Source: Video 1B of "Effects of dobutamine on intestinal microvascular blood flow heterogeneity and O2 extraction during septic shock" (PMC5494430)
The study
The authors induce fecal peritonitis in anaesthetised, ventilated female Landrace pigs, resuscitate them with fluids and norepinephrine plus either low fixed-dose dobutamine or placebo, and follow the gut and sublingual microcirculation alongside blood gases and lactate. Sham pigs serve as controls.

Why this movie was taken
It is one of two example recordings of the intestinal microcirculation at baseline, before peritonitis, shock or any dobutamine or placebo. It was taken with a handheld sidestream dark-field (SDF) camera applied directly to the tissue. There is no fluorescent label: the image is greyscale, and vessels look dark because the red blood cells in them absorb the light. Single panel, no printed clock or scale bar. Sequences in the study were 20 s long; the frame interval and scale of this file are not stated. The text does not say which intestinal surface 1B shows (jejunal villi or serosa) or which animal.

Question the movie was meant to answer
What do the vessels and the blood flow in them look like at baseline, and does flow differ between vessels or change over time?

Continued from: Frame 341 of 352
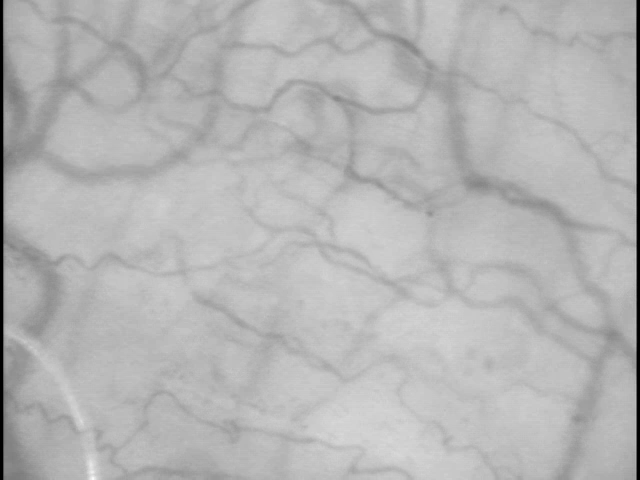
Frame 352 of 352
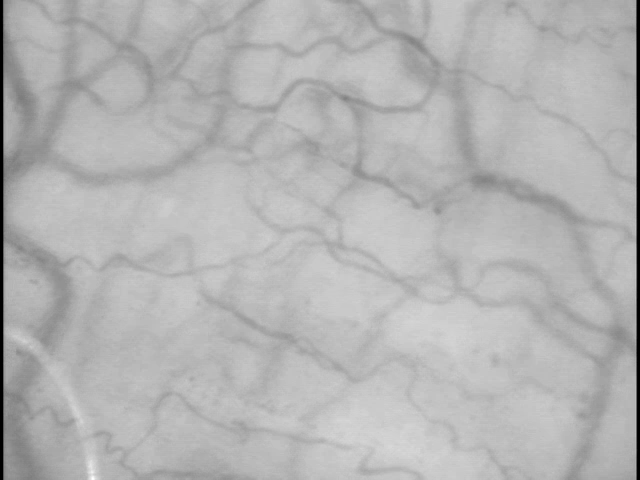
The gut wall ends its fourth outward slide and recoils: it slows to a near halt at about frames 343–347, then slides back, quickest around frames 348–350. Four slides about 91 frames apart, each reversing, make ventilation the most economical driver. Red cells still run along the arched loop and the lower oblique capillary as the movement reverses.

A fine curved capillary between the ring and the trunk's lower branch becomes traceable during the recoil, while the vertical link below the mid-field junction, lying across the movement, fades. Tilt and motion blur explain this pair better than recruitment and derecruitment.

Over the whole recording, this pre-septic network stays filled, its wider vessels hold their calibre, and the fine vessels that can be followed keep flowing in one direction. Flow is not uniform: the loop and both lower capillaries run at similar high speed, whereas the oblique capillary is slower and dropped several times to about a quarter of the loop's speed before recovering. Slow bright bodies in the loop are probably rolling leukocytes. Most wide vessels are too blurred for their speed to be read.

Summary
The gut wall is supplied by a branching network in which arterioles set inflow, capillaries bring red cells close to tissue for oxygen exchange, and venules drain them. Haemoglobin makes the red-cell columns visible, while vessel walls and plasma stay unseen. The flat mesh without villi suggests serosa; the companion baseline recording 1A does show villi. Throughout this pre-septic recording wider vessels stay filled at steady calibre, and red cells stream through the fine vessels that can be followed, each in one direction. One upper limb of the trunk runs into its confluence, supporting a collecting venule.

The largest visible event is tissue movement. The wall slides outward four times, from about frames 61, 150, 241 and 334, and recoils each time. The 91-frame cycle, also present in recording 2B, makes ventilation the likeliest driver. At frames 161–163 an extra lurch leaves a lasting offset, probably probe slippage. Vessels leaving and re-entering view remain filled, and loop flow continues through the slides, so nothing indicates lost perfusion or recruitment.

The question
Mostly answered. Vessel appearance is clear: a connected network of filled trunks, branches and winding capillaries that keeps its architecture. Flow also differs between vessels. Once tissue motion is removed, red cells cross the arched mid-network loop in about 14 frames; the trunk's upper limb and the lower oblique and wavy capillaries run at similar speed, while the capillary leaving the loop for the opposite junction runs at about two-thirds of it. Flow changes over time too: that capillary falls to about a quarter of the loop's speed around frames 19–37, 109–127 and 181–240, then recovers, with no matching slowing in the loop. So flow is continuous and moderately heterogeneous even at baseline. Absolute speeds need the frame rate and scale, and most wide vessels are too blurred to read. The fading at frame 162 and return at 163 show how motion can imitate interrupted perfusion.

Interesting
First, bright bodies creep along the loop at a few per cent to less than a tenth of red-cell speed (163–331). They are probably rolling leukocytes, which in such recordings are bright defects moving slower than the stream [PMC6164176]; plasma pockets are less likely because red cells overtake them. Labelling leukocytes would test this. A few before sepsis would matter as a baseline, since rolling and adherence were higher in septic patients than controls [PMC6164176].

Second, the oblique capillary's slow phases follow pale gaps with packed trains behind (19–37, 109–127, 196–217). A large cell, perhaps a leukocyte, may hold up the column; uneven splitting at the branch point is the alternative. The slowing is well supported, its cause a guess. The lower oblique capillary's beading combines two apposed strands with moving trains.

Third, the serosa repeatedly slides and recoils, and the wavy capillaries near the lower margin (163, 191, 305) may be slack that allows stretching. I am confident of the rhythm and fairly confident of its driver; the slow phases in the oblique capillary do not keep step with it, so there is no evidence for a ventilatory effect on flow. Recording airway pressure with a brief ventilator pause would settle this.

